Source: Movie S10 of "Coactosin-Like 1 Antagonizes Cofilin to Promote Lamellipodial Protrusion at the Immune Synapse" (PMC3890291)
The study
The authors deplete or re-express the F-actin-binding protein COTL1 in human Jurkat T cells, and deplete cofilin, another protein of the same ADF-H family, then test what this does to actin where a T cell meets an antigen-presenting B cell.

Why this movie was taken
It is the double-depletion condition, a Jurkat T cell stably expressing GFP-actin and transfected with shCOTL1 plus shCofilin, meeting a Raji B cell loaded with the superantigen SEE. It is to be compared with vector-only and single-depletion cells filmed the same way. Live confocal imaging; four panels: top left blue (CMAC dye, marks Raji B cells), top right green (GFP-actin in the T cell), bottom left transmitted light (apparently DIC), bottom right merge. Methods: one image every 20 s for about 33 min, started when the T cell contacted the B cell; 100 frames fits this. No clock is printed. Scale bar 10 µm.

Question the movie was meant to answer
With both COTL1 and cofilin depleted, how are GFP-actin and the T cell's shape distributed at the contact with the B cell, and do they change over time?

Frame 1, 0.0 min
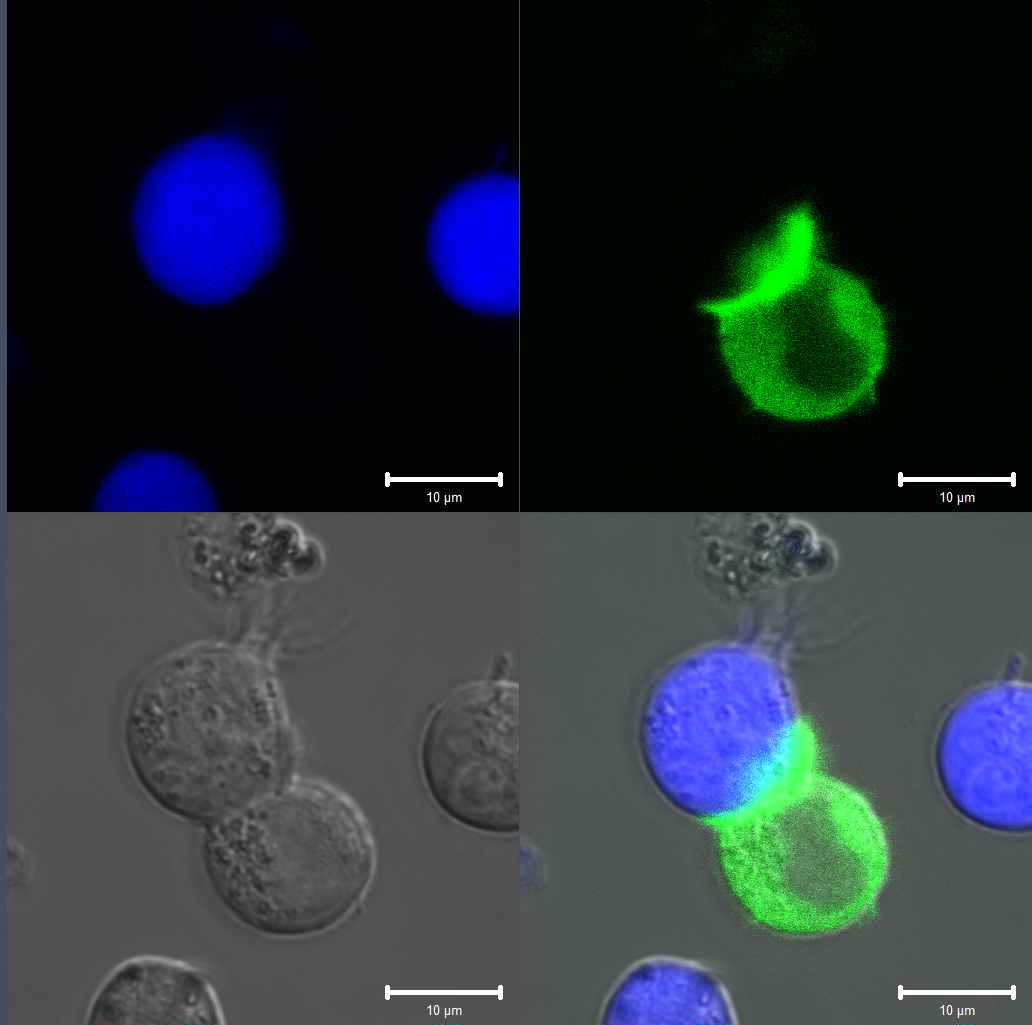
A T cell is meeting an antigen-presenting cell. SEE bridges MHC class II on the Raji B cell to the Jurkat T-cell receptor, and in work on normal T cells the resulting signalling through Vav, Rac and WAVE2 drives Arp2/3 to build branched actin at the contact. That actin pushes a lamellipodium over the partner, flows inward, and is usually thinned from the centre as filaments turn over. Cofilin severs old filaments and returns monomers. COTL1 also binds F-actin but is thought to stabilise it, partly by opposing cofilin. Removing both asks whether the lamella can still form and hold its shape.

The synapse has already formed and polarised actin strongly. GFP-actin, which reports both monomer and filament, is far brighter along the T cell–B cell interface than in the rest of the cortex, so this is probably dense F-actin. It extends past the T cell's rounded body as a thin edge on one side and a broad flap along the B cell's flank on the other. Fainter signal overlapping the B cell suggests a sheet cupping it above or below focus. The nucleus excludes GFP-actin, and granular organelles lie to one side of it, some near the contact. Both shRNAs therefore still permit initial actin recruitment; how well the lamella lasts remains to be seen.

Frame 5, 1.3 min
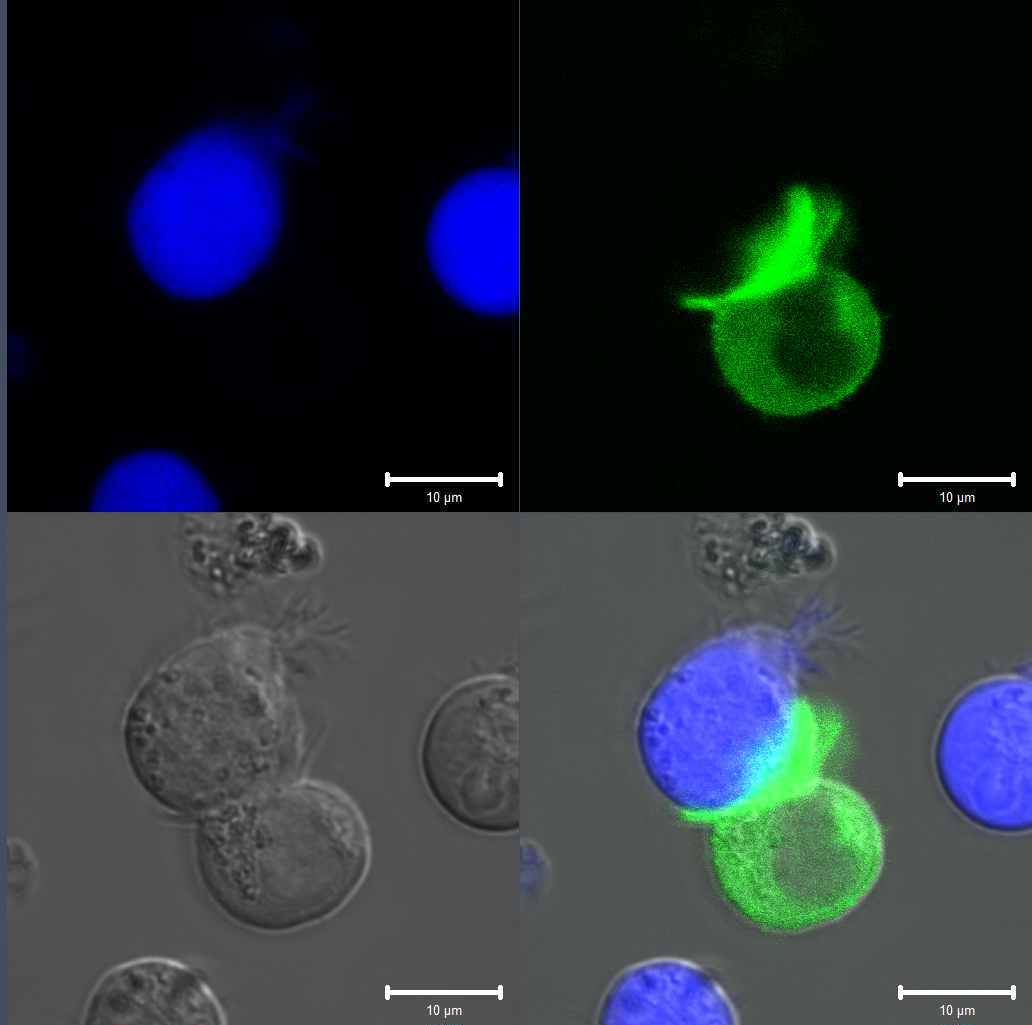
The T cell is still extending its lamella around the B cell, so its actin can assemble and push with both shRNAs present. The thin edge on one flank and the flap on the other each lengthen by roughly 1–2 µm, at a pace that fits continued Arp2/3-driven growth, although sliding or unfolding of existing sheet could contribute. From about 0.7 min the flap splits: one leaf stays against the B cell while a fainter one peels outward into the medium. This is probably a ruffle, where protrusion outpaces adhesion to the partner. Control cells may ruffle too, so it cannot yet be blamed on the depletions.

GFP-actin stays dense across the interface with no visible central clearing, while the T cell's cytoplasm dims by about a fifth and its small rear spikes shrink away. The cell's total GFP-actin barely changes and the share lying along the B cell rises from about 40 to 45%, so actin is being drawn to the contact rather than bleached. The B cell is active too, narrowing toward its far pole and fanning out fine protrusions there.

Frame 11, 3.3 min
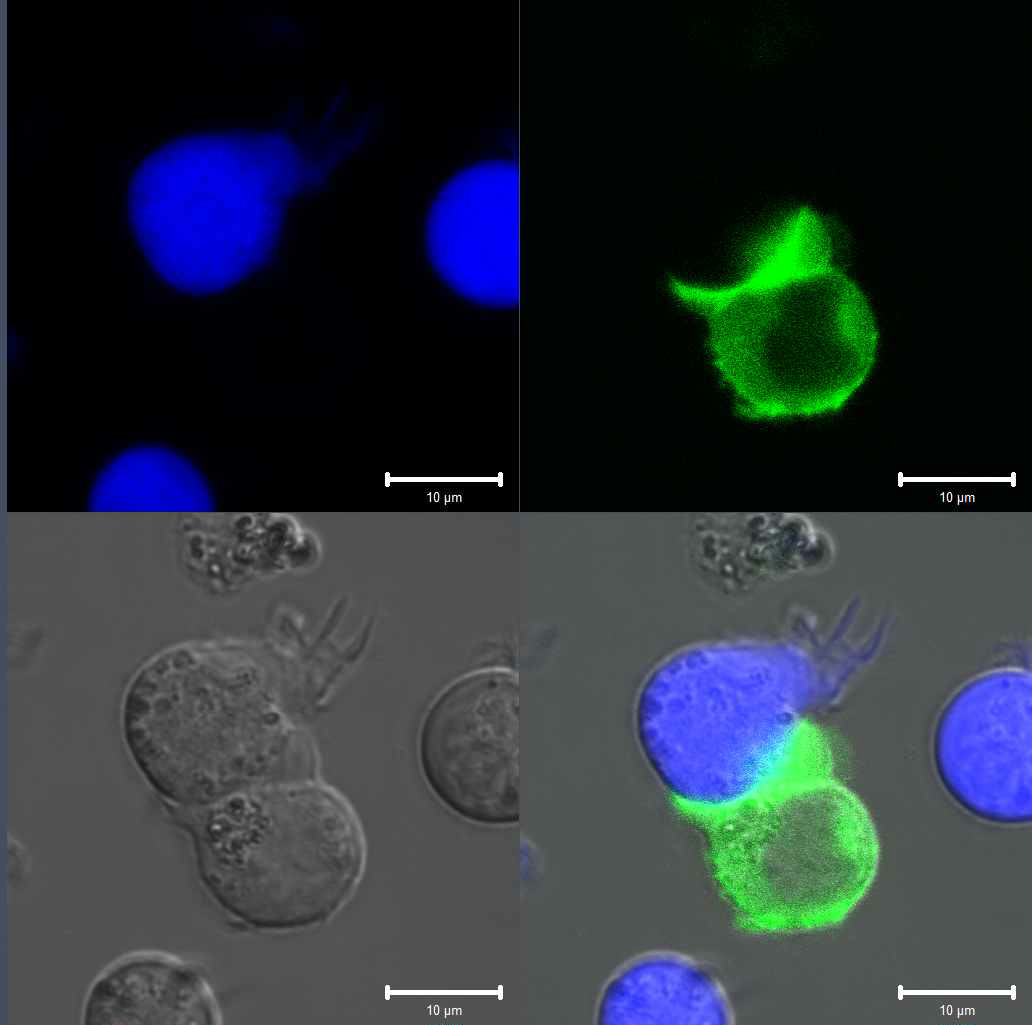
The T cell's lamella is now remodelling unevenly while the cell begins to polarise its interior. On one flank the thin edge thickens and curls up along the B cell, gaining about 1.5–2 µm. On the other, the flap withdraws by nearly 2 µm and its outer leaf shortens and folds back into a single wedge. Unanchored ruffles commonly collapse like this, so some lamellar actin is still being reorganised despite both shRNAs. GFP-actin stays dense along the interface, again without obvious central clearing, although with the flap's retreat the share of the cell's signal near the B cell slips back to about 39%.

From about 2.0 min the T cell also builds actin at its far pole, first as a small bump, then as a bright, spiky, flattened band by 3.3 min. Bleaching or a one-way shift of actin to the contact therefore cannot explain the whole pattern.

The granular organelles gather from an elongated array into a compact cluster beside the synapse. This probably reflects microtubule-driven movement toward the centrosome, which reorients to synapses in other T cells, though it is unlabelled here.

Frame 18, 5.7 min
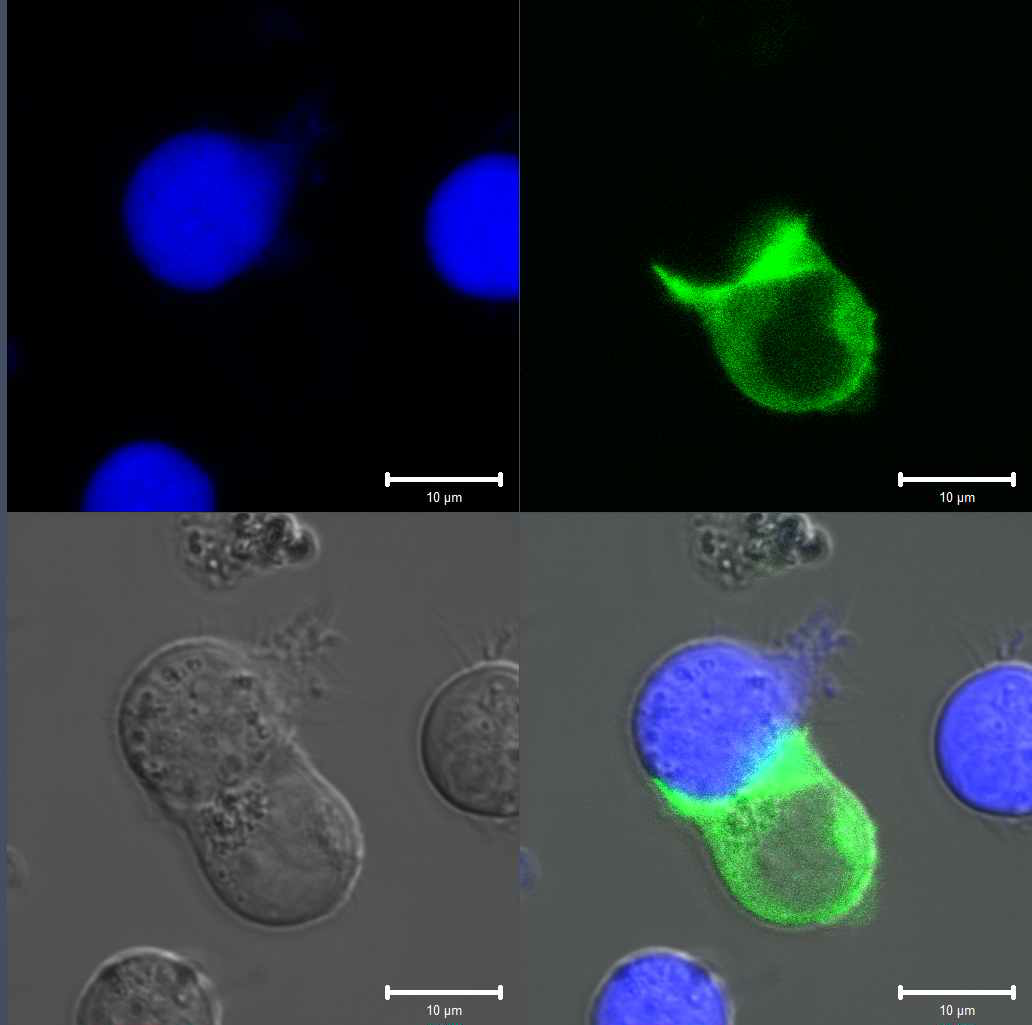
The T cell is becoming more tapered toward the B cell and is dismantling its rear actin, although its body does not yet move closer: the distance between the two cell centres stays near 11.5 µm. The spiky rear cap persists to 4.0 min but is gone by 4.7 min, leaving a smooth, rounded rear. As it goes, GFP-actin away from the contact falls while the signal near the B cell hardly changes, so the cap's actin did not simply move into the synapse. Filaments can therefore probably still be lost quickly with both shRNAs present, through residual cofilin, other disassembly factors or myosin-driven flow, though actin may also have left the imaged plane. A thicker, slightly spiky patch builds on one side from about 5.0 min.

At the contact, the flap's outer leaf is absorbed and the T cell's shoulder straightens into a taper, probably by cortical contraction and spreading adhesion. The opposite edge gains about 1 µm along the B cell. GFP-actin stays dense at the interface without clear central clearing, although a slightly thinner stretch now separates the wedge from the advancing edge. The organelle cluster abuts it.

The B cell begins to round up as its tapered pole shrinks and its long protrusions shorten into a fine tuft.

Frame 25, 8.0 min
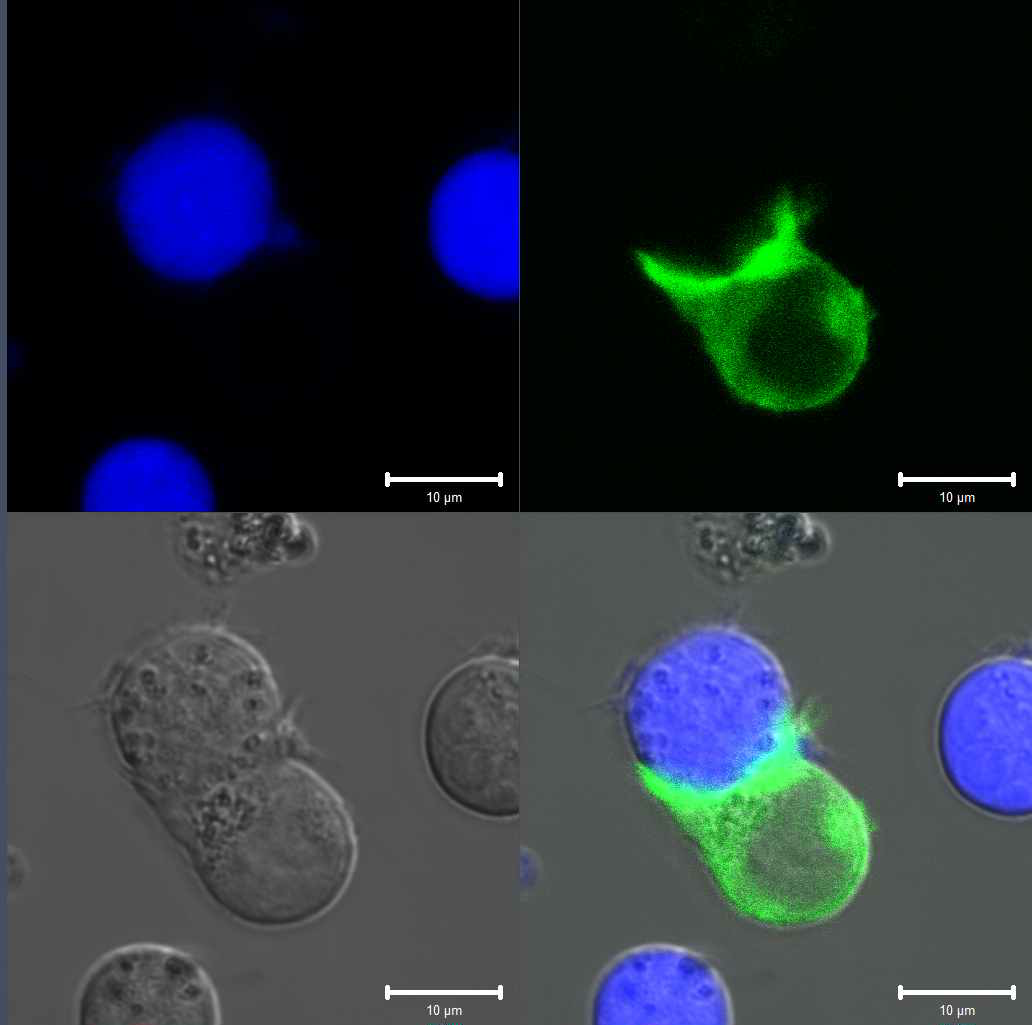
The T cell is broadening one side of its grip on the B cell while its opposite flap thins. The left-flank edge thickens and advances about 1 µm along the B cell, and cytoplasm fills the straight taper behind it, with the granular organelles still clustered against the contact. The lamella is therefore still reaching forward, probably through actin assembly coupled to cortical tension. The T cell's centre stays back, about 11.8 µm from that of the B cell, so the cell is stretching toward its partner rather than being drawn in bodily. The broad wedge on the other flank narrows into a taller, frayed projection, so that side is being reshaped rather than simply lost.

GFP-actin remains dense along the interface, and the share of the cell's signal near the B cell rises from about 43 to 48% as the cytoplasm dims slightly. The band is thinnest between its two thick ends, but only by about a fifth and it was similar before, so this is not clear central clearing. At the rear, a bright cortical strip with a faint lobe outside it peaks at 6.3–6.7 min and vanishes by 7.3 min, possibly a small bleb or ruffle. This supports continued cortical turnover; the side patch persists.

The B cell has drawn in its polar tuft and rounded up, leaving a small CMAC-positive protrusion beside the frayed flap.

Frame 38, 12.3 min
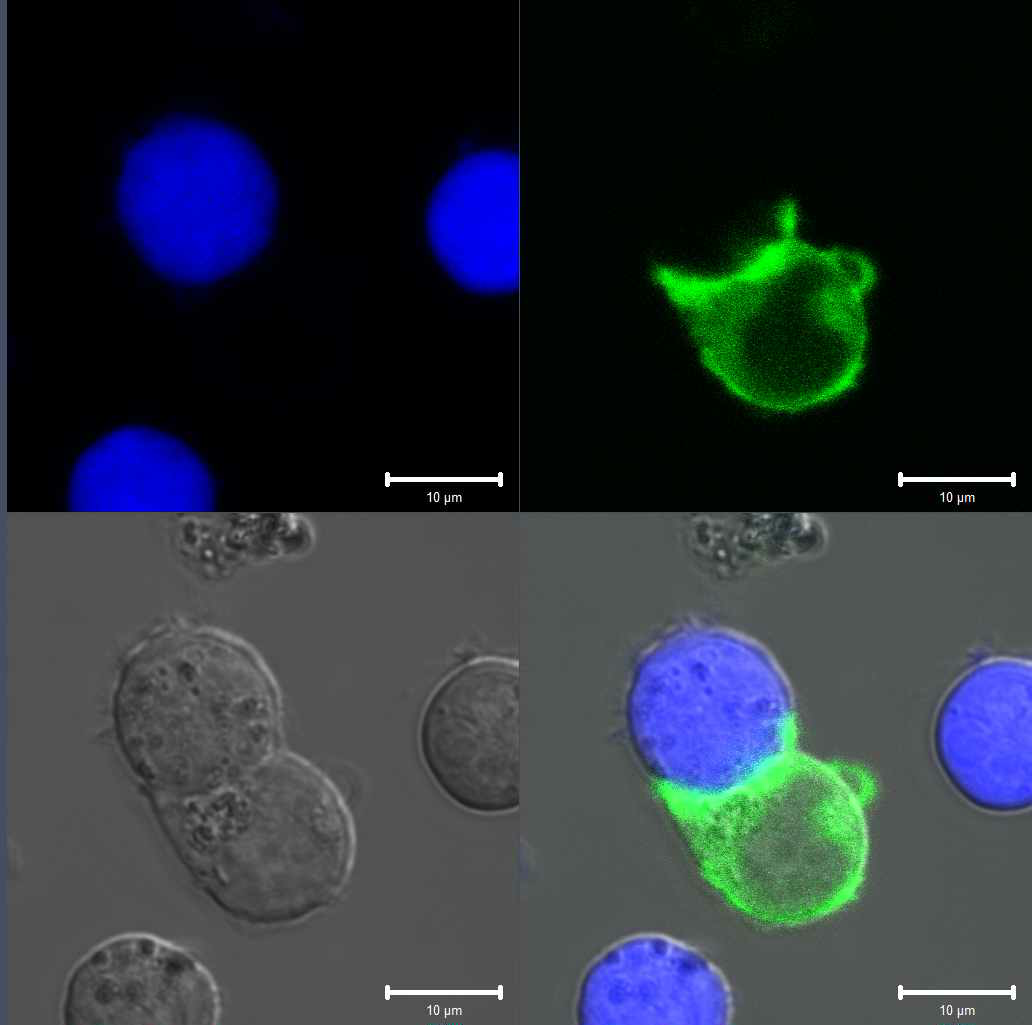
The T cell is now drawing its lamella in, and actin is starting to leave the synapse. The left-flank edge falls back by roughly 2 µm along the B cell, unevenly: it becomes blunter and thicker by 9.0–10.3 min, with a dense, frayed base, then retreats again. The opposite flap loses its frayed leaves and narrows to a stalk, which first lengthens by about 1 µm along the B cell until about 10.3–11.0 min and then shortens. Actomyosin contraction or faster actin loss than assembly could do this, as could weakening adhesion. GFP-actin still forms a continuous band without clear central clearing, with the organelles clustered behind it, but the share of the cell's signal near the B cell drops from about 48% at 10.0 min to 38% at 12.3 min while the cell's total stays level. Actin is thus probably returning to the cell body.

Away from the contact, the T cell's cortex stays active. A side spike appears by 8.7 min, persists to 10.0 min, then shrinks. A wisp lifts from the shoulder at 11.3 min and by 11.7 min is a loop already rimmed with GFP-actin. Actin this early favours a curled ruffle over a bleb, whose membrane usually starts with little actin, although a brief actin-free start could fall between frames.

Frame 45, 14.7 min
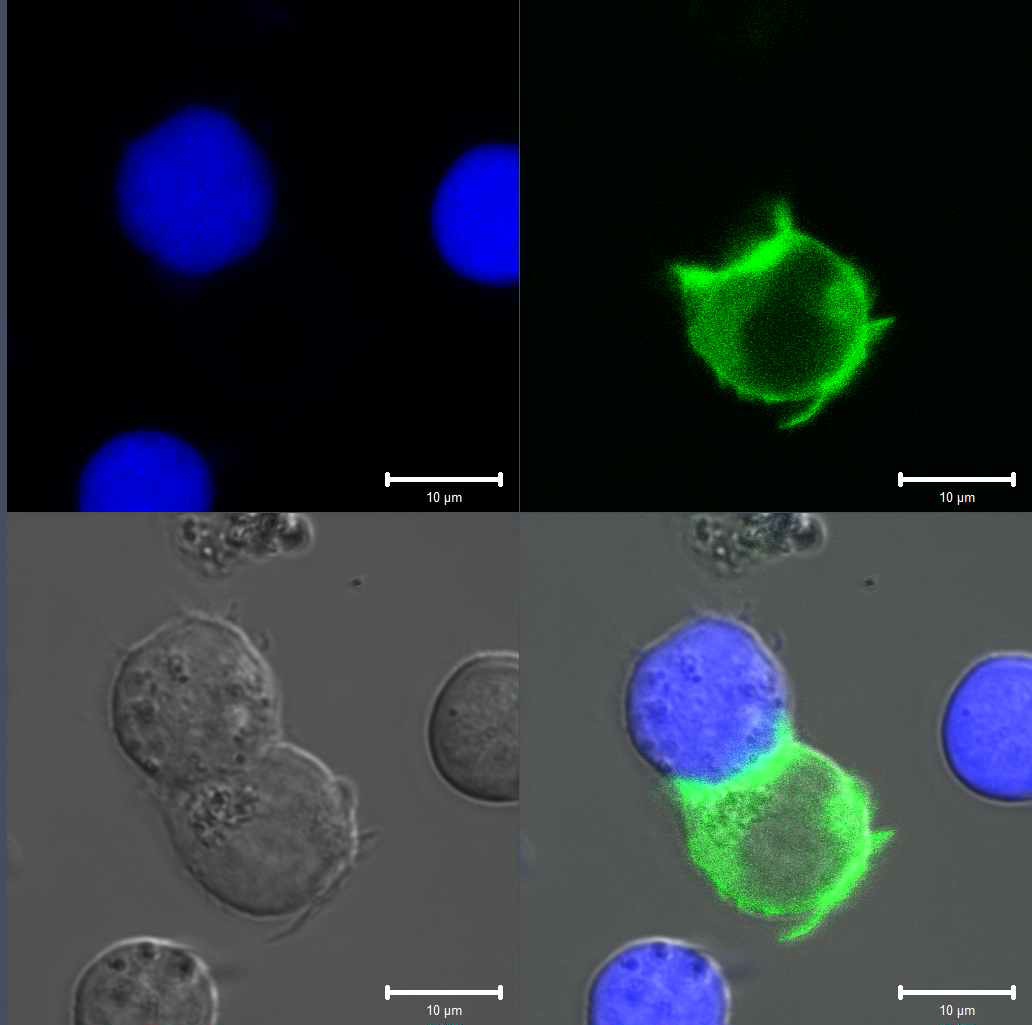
The T cell is loosening its spread grip on the B cell and returning actin from the synapse to the rest of the cell. On the left flank the lamellar edge creeps back steadily by another 1.5–2 µm, shortening the visible contact from about 12 to 10 µm. The straight taper behind it rounds outward, which fits cortical tension with weaker adhesion or less actin pushing at that edge. The opposite stalk shortens but persists. The share of GFP-actin near the B cell falls further, from about 38 to 31%, as the cytoplasm brightens by about a fifth and the total does not fall, so actin is redistributing rather than bleaching. The remaining band is thinner but continuous, without clear central clearing, and the organelles remain beside it, so the core synapse and its polarity hold.

The shoulder loop flattens against the cortex within about a minute, staying actin-rich, as a collapsing ruffle would. Toward the rear, a small bump at 13.0–13.3 min grows into a thin, curved, actin-rich flap about 4–5 µm long by 14.7 min, with a spike on the neighbouring side. This is probably a ruffle seen edge-on. Actin can still drive rapid protrusion, so the retreat at the contact is unlikely to reflect a general failure of assembly.

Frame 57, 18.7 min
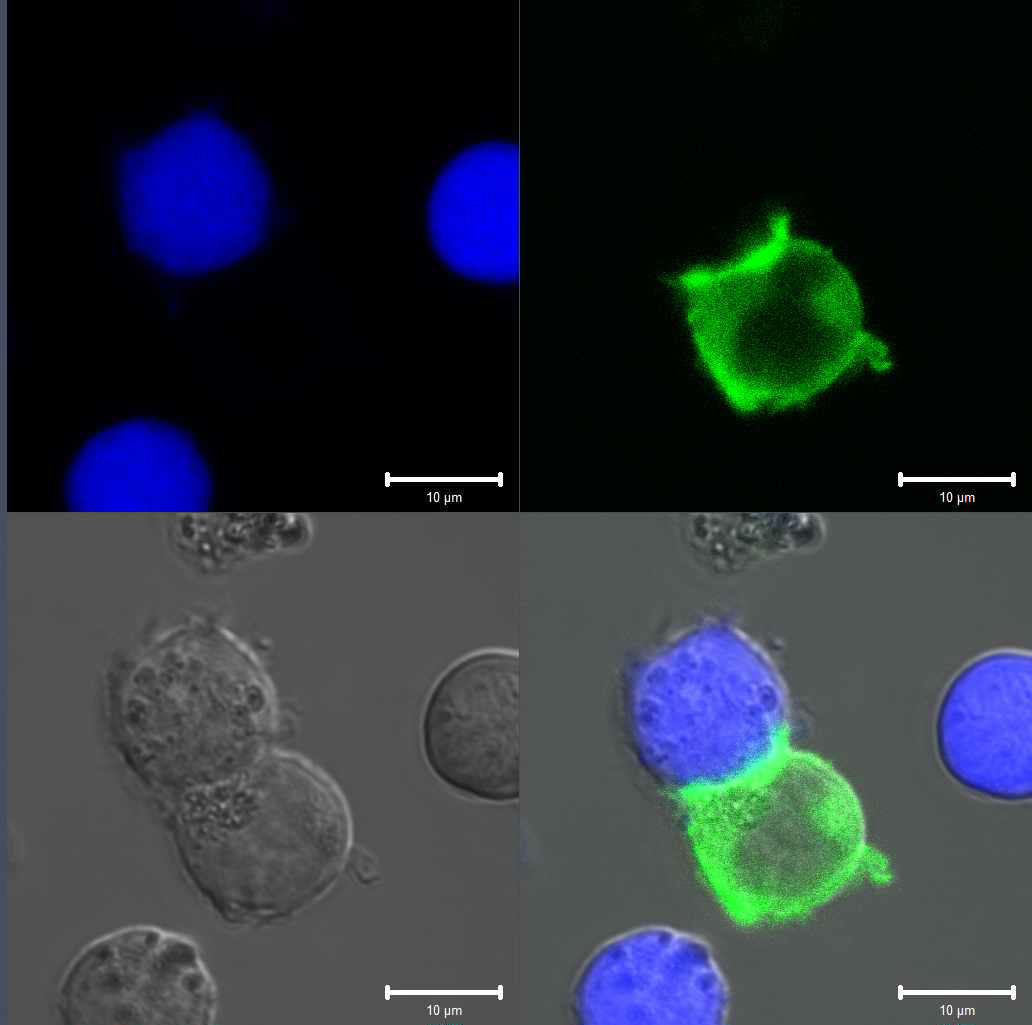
The T cell gives ground only slowly now at the synapse, while actin at its free side and rear keeps turning over. The contact stays close to 10 µm long, though the left edge slips back by about another 1 µm along the B cell, and the stalk persists. The share of GFP-actin near the B cell falls to about 27% by 16.7 min and then levels off. The band remains continuous without clear central clearing, with the organelles clustered behind it, so the core contact appears to be stabilising at a smaller actin content.

The rear flap folds back against the cortex by about 16.7 min. A second flap opens on the left rear at 16.0 min, curls up along the flank and is folded in by about 17.3 min, just where actin then builds into a bright rear corner. Its actin probably feeds that corner, and the adjoining flank straightens, probably under cortical tension. The side spike opens by 16.0 min into a faint fan, then a bright-rimmed lobe that curls and shrinks to a hooked stub. This sequence fits a ruffle better than a bleb, although a bleb forming beside the spike is possible. These cycles take only minutes, so the depletions have not frozen cortical actin.

The B cell becomes more angular and briefly extends a CMAC-positive side protrusion around 17.3–18.0 min.

